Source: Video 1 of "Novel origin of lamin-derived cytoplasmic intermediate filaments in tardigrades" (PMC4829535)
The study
The authors search transcriptomes and genomes of tardigrades and onychophorans for intermediate filament proteins (a family that includes nuclear lamins and cytoplasmic filaments). They place the sequences on an evolutionary tree, locate the proteins in the freshwater tardigrade Hypsibius dujardini with antibodies, and express one of them in cultured human cells.

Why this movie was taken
It documents how the study animal responds to freezing, a severe mechanical stress on its tissues. It is a time-lapse of whole H. dujardini specimens thawing after 4 days frozen in ice. A title card with this information opens the file; the single-panel view follows. The image looks like ordinary transmitted light, with no fluorescent marker mentioned, so grey levels and colours are not a reporter signal. Several tardigrades lie among smaller rounded or oval objects that the paper does not identify. No genetic change or drug is mentioned. No clock or scale bar is visible in the frames checked; frame interval and magnification are not stated.

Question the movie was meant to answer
What happens to frozen tardigrades during thawing, do any of them move, and if so when and how?

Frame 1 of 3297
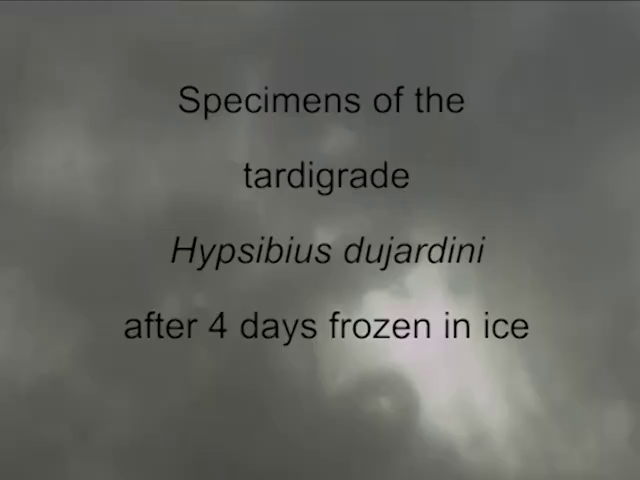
The animals here are *Hypsibius dujardini*, freshwater tardigrades that the title card says spent four days frozen in ice. Each is a sub-millimetre animal with a flexible cuticle secreted by a single-layered epidermis. Slender muscle cells attached to that cuticle pull against the pressurised fluid of the body cavity to bend the trunk and work four pairs of clawed legs, coordinated by a brain and a chain of ventral ganglia.

Freezing strains all of this. In other animals, growing ice concentrates the remaining solutes, draws water out of cells, and presses on or shears tissue; ice forming inside cells is usually more damaging still. Epithelia must keep their cells intact and joined while they shrink and swell again. Intermediate filaments could help bear that load, hence the study's interest, but this unlabelled movie can test only whether whole animals regain movement, not which protein protects them.

For now the animals' state cannot be read. Behind the title lie only blurred dark and bright patches, probably ice scattering the transmitted light, and no body, leg or claw can be made out. Cold or ice should hold muscle and nerve inactive at this stage, but a single frame cannot show stillness, let alone separate dormancy from death.

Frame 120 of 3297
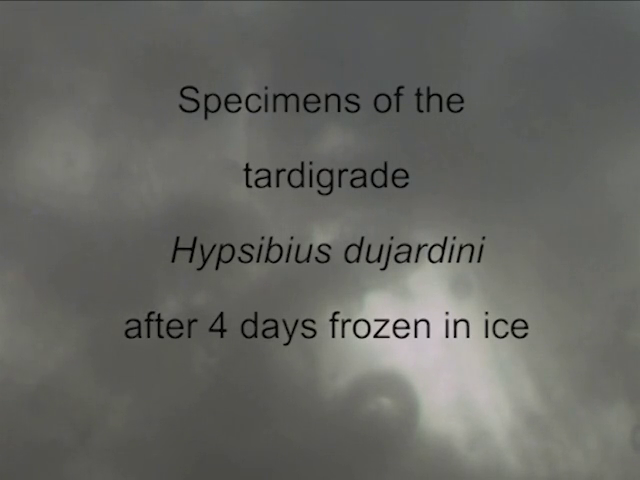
The tardigrades give no sign of activity over this interval: no trunk bends, no leg swings, and no animal can yet be told apart from the blurred material around it. The patches of light and shadow keep their places and outlines, as expected if the medium is still solid and has not begun to flow. The slightly crisper detail is too small to count as melting. The background behind the title could also be a held still, so this stillness is weak evidence about the animals.

One dark, rounded body with a bright centre stays fixed beside the brightest patch. It has no visible legs or segments, and is more likely a gas bubble caught in the ice than a tardigrade, though one of the unidentified round objects is possible. If the animals are still encased, ice would block movement even in living muscle, so viability remains untested.

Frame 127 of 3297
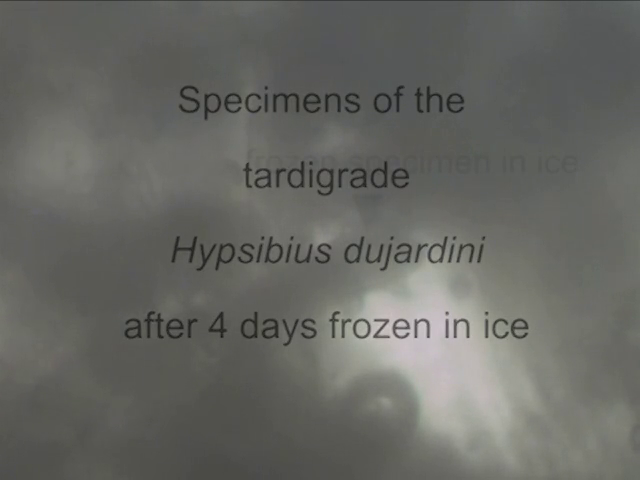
The tardigrades have not visibly changed: no body bends or shifts, and the surrounding patches of light and shadow keep their places, so the ice shows no sign of giving way. What is new is the authors' fading-in label, "frozen specimen in ice", with a faint dark wedge below it that is probably the start of a pointer rather than part of an animal. The label supports the earlier reading that at least one animal in view is still encased, although its trunk and legs cannot yet be separated from the ice scattering light around it.

In that state, muscles could not swing the legs against solid ice even if their cells were intact. Whether ice also fills the body cavity, or has entered cells, cannot be seen. Work on other tardigrades suggests that some tolerate ice in their body fluids, but survival here remains untested until the animals are free to move.

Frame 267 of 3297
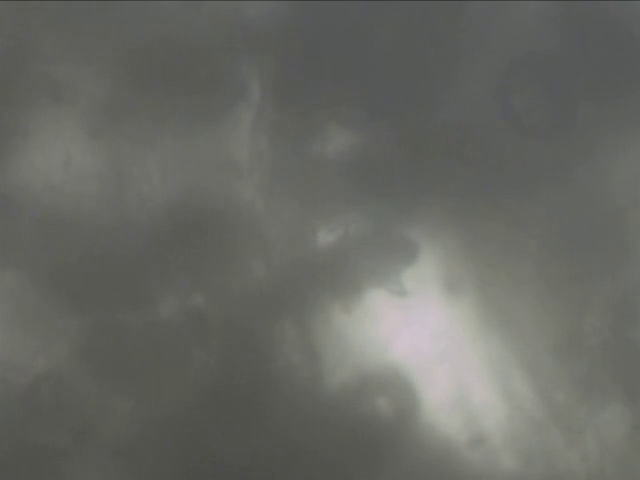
One tardigrade can now be picked out, still held in ice and showing no movement of its own. The authors' pointer marked a dark, elongated body whose blunt end stands out against the brightest patch, and that end has kept its place and angle throughout. A small pointed projection on its underside has gradually become clearer, probably a leg, perhaps with claws. It sharpens without swinging, so the ice in the light path is probably changing, or the focus has shifted; muscle contraction is not needed to explain it.

The trunk looks extended rather than drawn into a compact tun, the barrel shape many tardigrades adopt when drying, though much of this body is still hidden. If so, the epidermis and muscles were probably frozen near full body length.

The nearby rounded object has lost definition while the animal's edge has sharpened, so the background is not a held still, as I had suggested it might be, and early thawing is possible. Survival is still untested.

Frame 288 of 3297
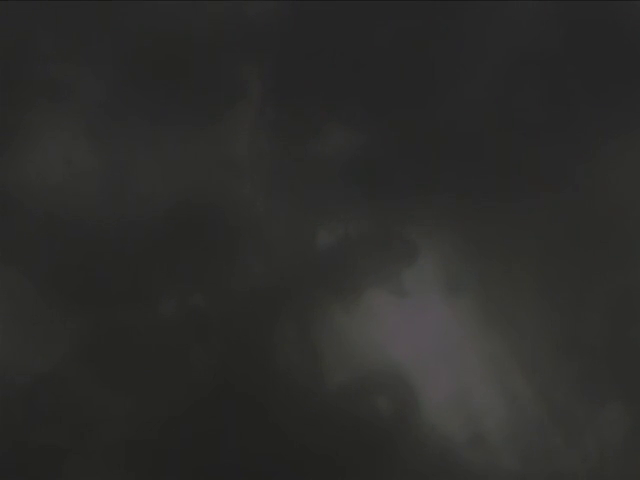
The tardigrade stays locked in place: its blunt end and the small projection beneath it, probably a leg, keep the same position and angle for as long as they can be made out. The rounded object nearby also stays put, so the ice gives no sign of releasing either of them. The whole view dims together, which is almost certainly an editing fade and says nothing about the animal or the melt.

This opening scene therefore ends with no movement seen in the one animal that can be picked out. That is what solid ice would impose on living or dead muscle alike, so it serves as a starting point for the thaw and leaves survival open. If the movie resumes later or with a different view, an unknown stretch of thawing may be missing, and the delay before any first movement could not be counted from here.

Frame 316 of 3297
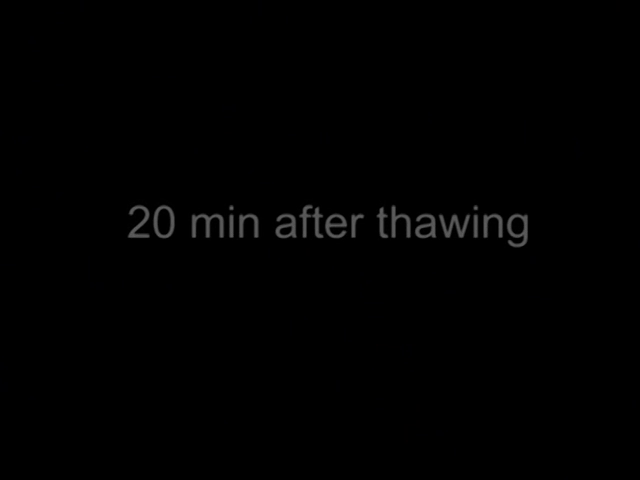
The tardigrades pass from frozen to thawed out of sight: the encased animal fades away unmoved, and the authors' card places the next view "20 min after thawing". The melt itself and any movement within those 20 minutes are therefore missing, as I had feared, though the gap now has a stated length. The card does not say whether the count starts when melting began or when it finished.

Once the ice is gone, stillness means something different, because muscle no longer has a solid block to push against. During such a gap, thawed cells in other animals take water back as the concentrated solutes are diluted, and their ion pumps must rebuild the gradients that nerve and muscle need. Intact epithelia must withstand that swelling. If these tardigrades survived, their cells were probably doing the same. Coordinated leg or trunk movement next would show that nerve and muscle had recovered, while stillness could mean slow recovery or death.

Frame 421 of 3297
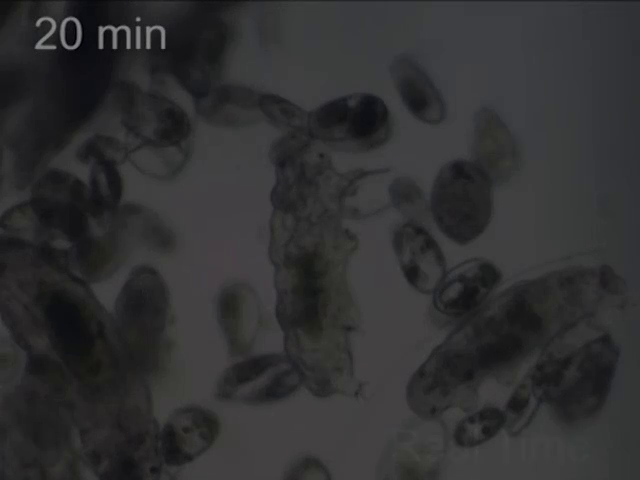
The tardigrades now lie in clear liquid at the stated 20 minutes, with trunks extended and not drawn into tuns. Thawing has removed the ice that scattered the light, so body walls, stubby legs and dark trunk contents, probably food in the midgut, can be seen. The central animal has a scalloped outline and a claw-like tip at one end, while its neighbour near the lower oval bodies looks fuller and smoother. The scalloping could mean that the body cavity has not regained its fluid pressure, or that muscles are pulling the cuticle into folds. No gross rupture is obvious, but cell damage would not show here.

Many oval bodies have a distinct wall and bright interior, so the rounded object I took for a gas bubble in the ice could instead have been one of these; nothing here decides between the two.

This is the first view after the gap, so movement cannot yet be judged. A "Real Time" label is fading in, so any leg or trunk movement that follows should play at its true speed.

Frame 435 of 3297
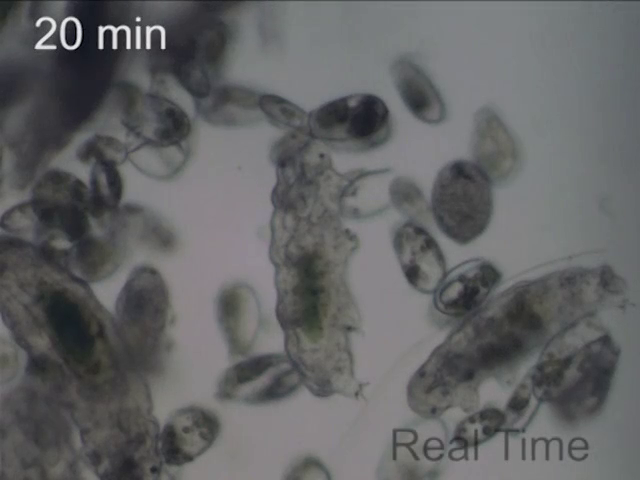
The tardigrades do not visibly move here: trunks, leg outlines and claws keep their places while the view brightens from the editing fade. With the ice gone, the animals are no longer locked in a solid block, but this stretch of real-time footage probably lasts only about half a second, too short to tell slow recovery from death.

The clearer view does give some anatomy. The central animal's claw-like tip now looks like a leg ending in forked claws, probably one of the hind pair, and a small dark spot at the other end could be an eye. Its midgut holds a dark, pigmented mass, probably algal food, still gathered in the middle of the trunk. This suggests that freezing did not grossly tear the gut wall, although finer leaks or dead cells would not show. The scalloped body wall also holds its shape, so neither a passing contraction nor rapid reinflation is seen.

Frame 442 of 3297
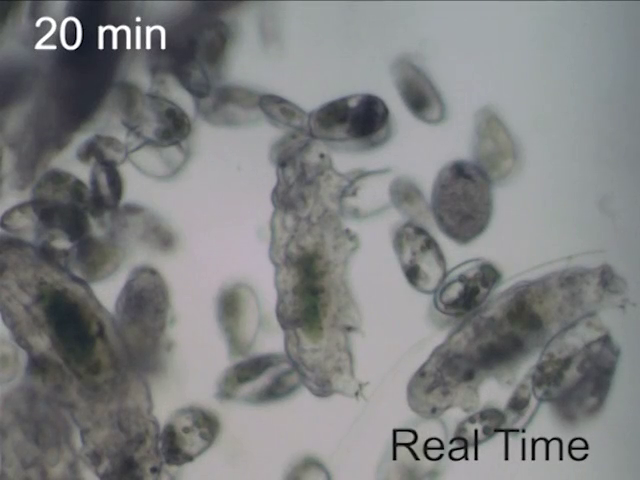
The tardigrades still do not visibly move: the central animal's forked hind claws, scalloped body wall and gut contents hold their positions, and neither its neighbour nor the larger animal on the opposite side bends its trunk. The rise in brightness is the end of the editing fade. This stretch probably covers only about a quarter of a second, and in walking *H. dujardini* studied elsewhere a leg cycle typically takes on the order of a second, so even an active animal might show little here.

The dark midgut mass stays compact in the animal at the edge of the group as well as in the central one, so gross gut rupture is not evident in either. Whether nerve and muscle membranes can fire again is a separate matter that only movement would reveal. The full-brightness view now gives a good reference posture for detecting the first leg or trunk movement.

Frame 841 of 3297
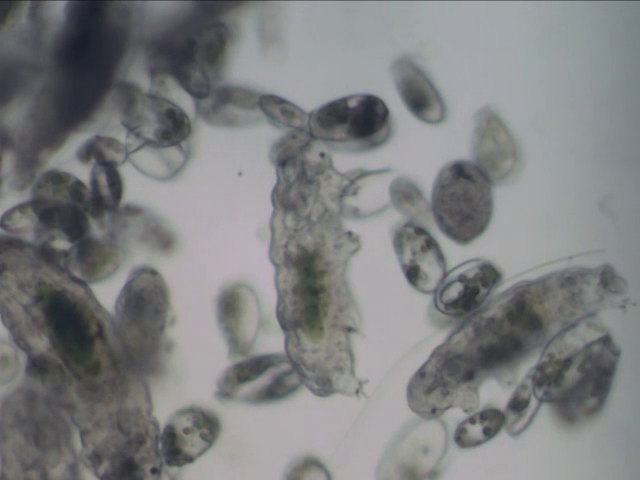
The central tardigrade makes the first movements of the thaw: its hind claws twitch while the rest of its body stays still. In the real-time section, where the authors' pointer marks these claws, both swing together through about 1% of the body length over roughly a second. At the labelled 10x speed they flick to and fro repeatedly, through about 2% of the body length, and the third leg begins to creep outward. The nearby oval bodies and the trunk just in front of the claws hardly shift, so neither drift nor focus explains this.

Reversing flicks need muscle that contracts and lets go. Leg muscle has therefore recovered some excitability and ATP by 20 minutes, probably driven by the rearmost ganglion, although muscle firing on its own would look similar. In this genus the hind legs are thought to serve mainly for grasping (PMC6837179).

No animal bends its trunk, steps or travels, so coordination along the body is not yet shown. The scalloped body wall and compact midgut mass also persist, so neither marked reinflation nor obvious gut movement accompanies this phase.

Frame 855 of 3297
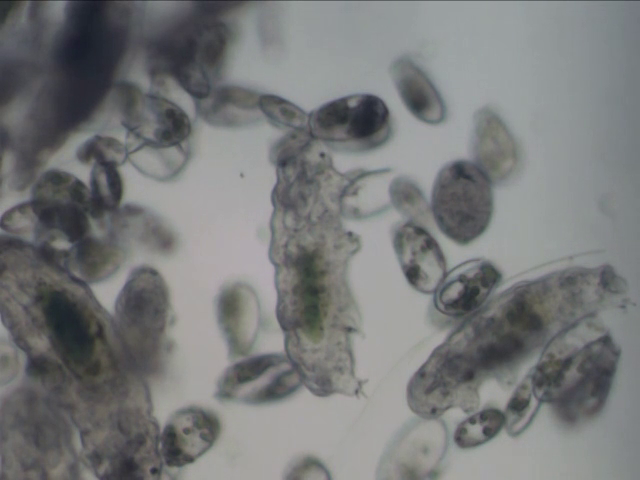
The tardigrades add little in this short stretch. The central animal's trunk and midgut mass keep their places, its neighbour neither bends nor shifts its legs, and its hind claws differ only by a tiny angle, well within the flicks seen just before.

The light level drops abruptly partway through, which is almost certainly an edit, and no speed label is shown, so the real time covered is unknown. A pause in claw flicking here therefore says nothing against recovery.

A small free speck beside the central animal drifts slightly while the bodies around it stay put. Loose particles drifting in liquid water agree with the claw movements in showing that ice no longer holds the animals. What limits them now is more likely internal: some leg muscle works, while the trunk muscles and the circuits that coordinate the legs have not visibly resumed. The animals that have not moved at all could be slower or dead.

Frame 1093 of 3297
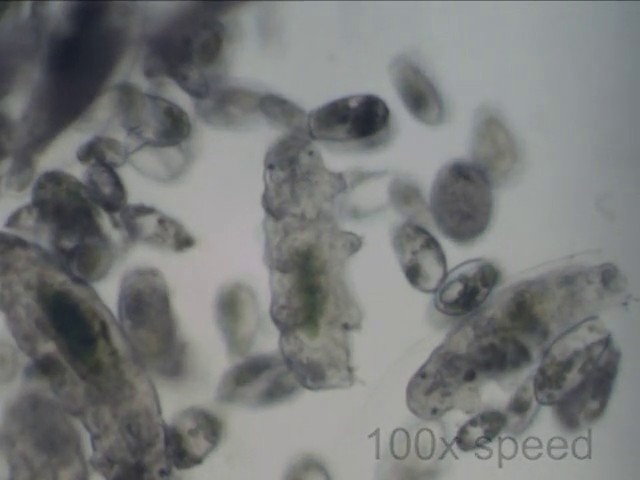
The central tardigrade's recovery spreads from its hind claws to other legs and then to its head. Little alters at first apart from a slow outward creep of the third leg. Once the labelled 100x playback is under way, that leg swings out until its clawed tip shows. The hind claws flick through about 3% of the body length and the hind leg is then drawn in, leaving only a fine claw tip visible. The front end broadens and leans sideways, and two dark spots, probably the paired eyes, come into view, which supports my guess that this is the head and suggests the body has rolled.

Focus also shifts late in this stretch and accounts for some of the sharpening, including most of what changes around the large animal at the edge of the group. It cannot move a leg to and fro, and neither can passive swelling. Muscles shortening against body-cavity pressure are the best explanation, now in more than one body segment. The opposite animal stays fixed relative to the oval bodies beside it.

The movements are scattered and do not add up to stepping, so the circuits that coordinate the legs have not visibly resumed.

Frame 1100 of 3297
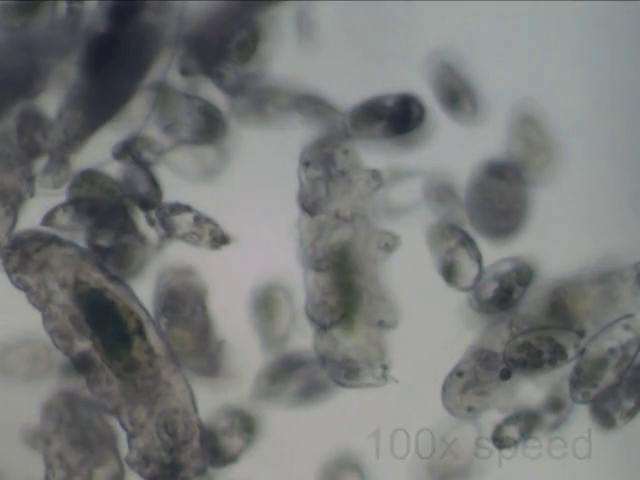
The tardigrades make no clear movement of their own here. The animals, the oval bodies and the empty space between them all slide together, so the slide or stage was shifted and the focus reset. Relative to its own trunk, the central animal's head, eye-like spots and midgut mass keep their places.

The new focal plane shows the stubby legs along one flank as rounded bulges, with a small claw-like tip still at the hind end, as expected if the hind leg is drawn in and not lost from view. A granular oval body now in focus overlaps the trunk of the animal on the opposite side, so not all of the dark material there need be gut contents.

If 100x still applies, this is probably under half a minute of real time. Sustained walking would probably have shifted the animals relative to one another, so locomotion has not visibly returned, though small muscle twitches could be hidden by the refocus.

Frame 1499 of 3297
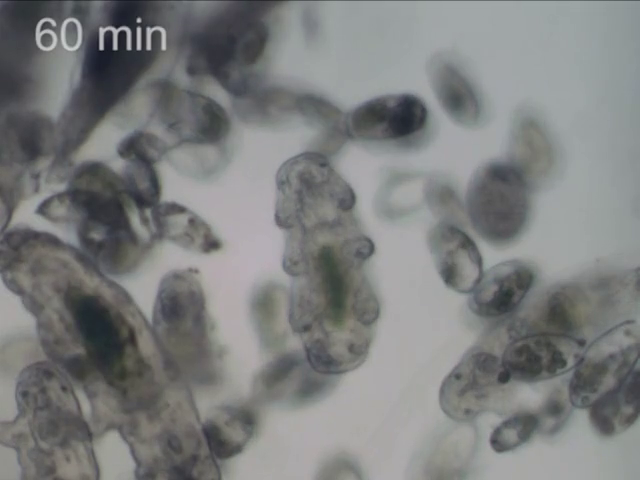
The tardigrades now show stronger signs of returning muscle activity. The clock advances from 40 to 60 minutes while most oval bodies hold their places, so the central animal's displacement is its own. Its head leaves the oval body it had touched and shifts sideways, its trunk shortens by about a tenth and turns, and its legs become compact rounded bulges along both flanks. Trunk and leg-retractor muscles shortening against the fluid-filled body cavity could do this. Passive swelling would not explain the shortening and turning.

Late in the interval, another tardigrade's head and stubby leg become sharp beside the large animal, where only a blurred shape had been. A gap opens between the two, and the large animal's leg shows there. The newcomer probably bent or crawled into the focal plane, though the step itself is not resolved. The opposite animal hardly moves, so recovery seems uneven. Coordinated walking is still not shown.

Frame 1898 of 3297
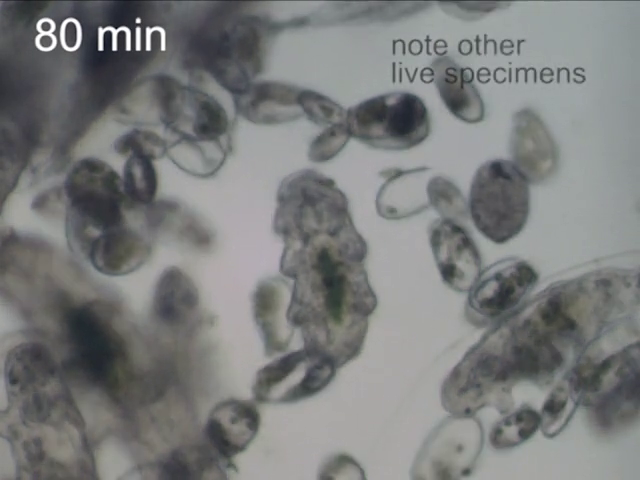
Muscle activity now appears in two tardigrades, as small postural adjustments and not travel. While the oval bodies hold still and the clock runs from 60 towards 80 minutes, the central animal's head turns and draws back toward a nearly fixed hind end, shortening the body by about another tenth, and its leg bulges change shape. Beside the large animal, the newcomer's head and eye-like spots shift and turn too. Repeated bending and retraction against the fluid-filled cavity fit working muscle, probably with recovering nerve drive, better than passive swelling. On the large animal's other flank, a blurred shape I had not recognised now shows a pair of dark claws, so it is probably another tardigrade.

By 80 minutes focus has changed abruptly, so the central animal's newly pointed legs and folded cuticle are weak evidence of contraction. The opposite animal's trunk and underside are now clear, with dark contents of its own besides the overlapping oval body. The authors' caption calls other specimens alive, implying recovery beyond one animal, but coordinated stepping is still not visible.

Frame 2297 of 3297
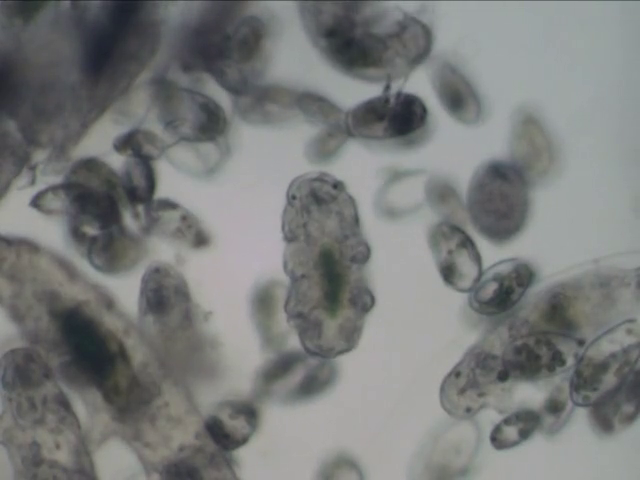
A tardigrade beyond the central animal's head now travels, the strongest evidence yet of recovered muscle and nerve function. It was absent at 80 minutes and comes into view within moments, as the authors' caption points to other live specimens. Over roughly the next 20 minutes its trunk bends and slides to and fro, while clawed legs at its rear, probably the hind pair, take a new position from one moment to the next. Near the 100-minute mark its head end sweeps in over the group, and the body then comes round until its hind claws reach onto a dark oval body. The oval bodies stay put throughout, so neither drift nor a stage shift carries it.

Such travel needs several legs to act together, with muscles steering them and body-cavity pressure probably helping to extend them. At 100x the individual steps are too fast to resolve, so the gait itself is not seen. The hind claws may be gripping; the muscles of the fourth legs suit grasping (PMC6837179).

The central animal stays in place but straightens its trunk, draws in its hind end and turns its head until both eye-like spots show. It is now about three-quarters of its 20-minute length. Its gut mass remains compact. The opposite animal does not move relative to the oval beside it, so recovery still looks uneven.

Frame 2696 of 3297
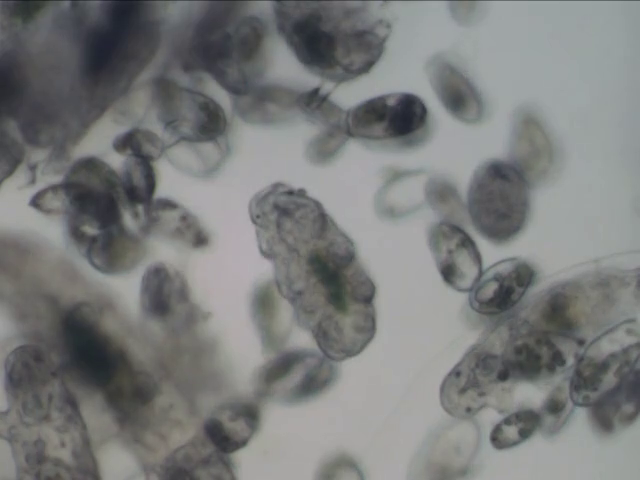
The tardigrade beyond the central animal's head holds with its hind claws, lets go, moves its whole body and takes hold elsewhere. The claws stay over the dark oval body for what is probably a few minutes at 100x, then leave it as the trunk lurches along the group. They reappear over the neighbouring oval body, leave once more and return, while the ovals hold still. Another tardigrade's head briefly comes in beside it and withdraws, so at least one more animal is mobile. When playback slows to the labelled 10x, the claws mostly keep their place while the other hind leg extends and folds repeatedly. This looks like grasping by one leg while its partner searches for a hold, which fits the grasping role proposed for the fourth legs (PMC6837179), though contact itself is unproven.

The central animal swings its head sideways around a nearly fixed hind end and rolls, so one eye-like spot moves to the edge. Trunk muscles shortening unequally would do this. It makes most of this turn before the "10x speed" label appears, but small movements of its trunk edge and legs continue through the 10x section.

The large edge animal blurs while nearby oval bodies stay sharp, so it may have moved in depth. The opposite animal remains still.

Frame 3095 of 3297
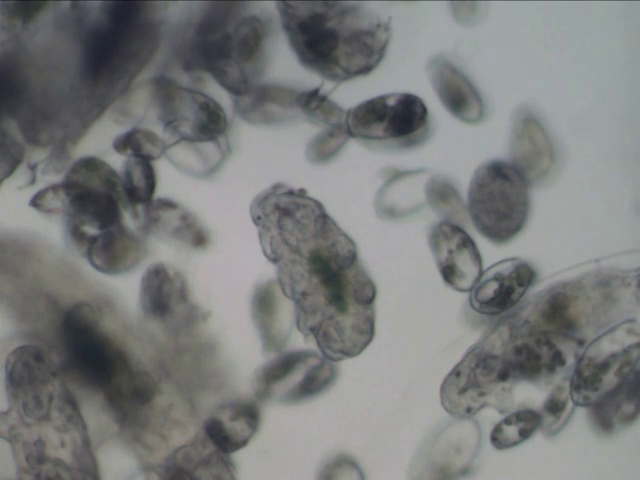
At two hours after thawing, two tardigrades move their legs on a scale of seconds without travelling. In the animal beyond the central one's head, the hind claws come away from the neighbouring oval body and reappear slightly farther along it a moment later, before playback is labelled real time, while the oval beneath them stays in focus. The leg was therefore probably lifted and set down again. Once playback is at true speed, its other hind leg folds in and extends again within about a second, repeatedly. The oval bodies stay put, so no stage shift causes this. One leg holding while its partner moves needs separate control of the two sides, presumably from the rearmost ganglion, with leg muscles retracting the claws and body-cavity pressure probably extending the leg.

The central animal keeps its head and gut mass almost fixed, but leg bulges on both flanks change outline at true speed and a small projection, probably a leg tip, appears on the hind flank. These are active leg movements in an animal that is not walking. The opposite animal and the newcomer do not visibly move, so ability to move still looks uneven, although quiet animals may only be pausing.

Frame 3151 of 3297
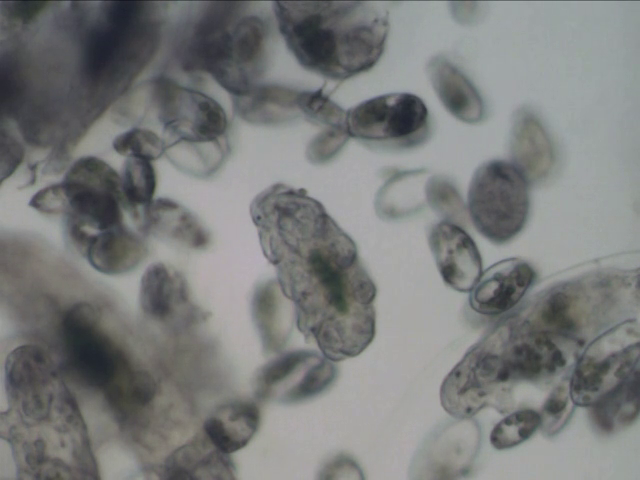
The tardigrade beyond the central animal's head keeps making small leg adjustments in this real-time stretch, which probably lasts about two seconds. Its slender claws stay over the same oval body but change angle a little, its other hind leg shifts slightly more, and its trunk edge and dark contents move by a smaller amount while the oval bodies hold still. Slight tension in the leg or trunk muscles, working against body-cavity pressure, would do this with the claws perhaps acting as an anchor. The change is small enough that it adds little to the earlier evidence of leg withdrawal and extension.

The central animal holds its head and gut mass in place while its leg bulges shift very slightly, and the opposite animal and the newcomer do not visibly move. Two seconds is long enough for a step or two in an actively walking *H. dujardini*, so none is walking normally here. In animals that moved earlier, this stillness more likely reflects a pause or incomplete recovery than death.

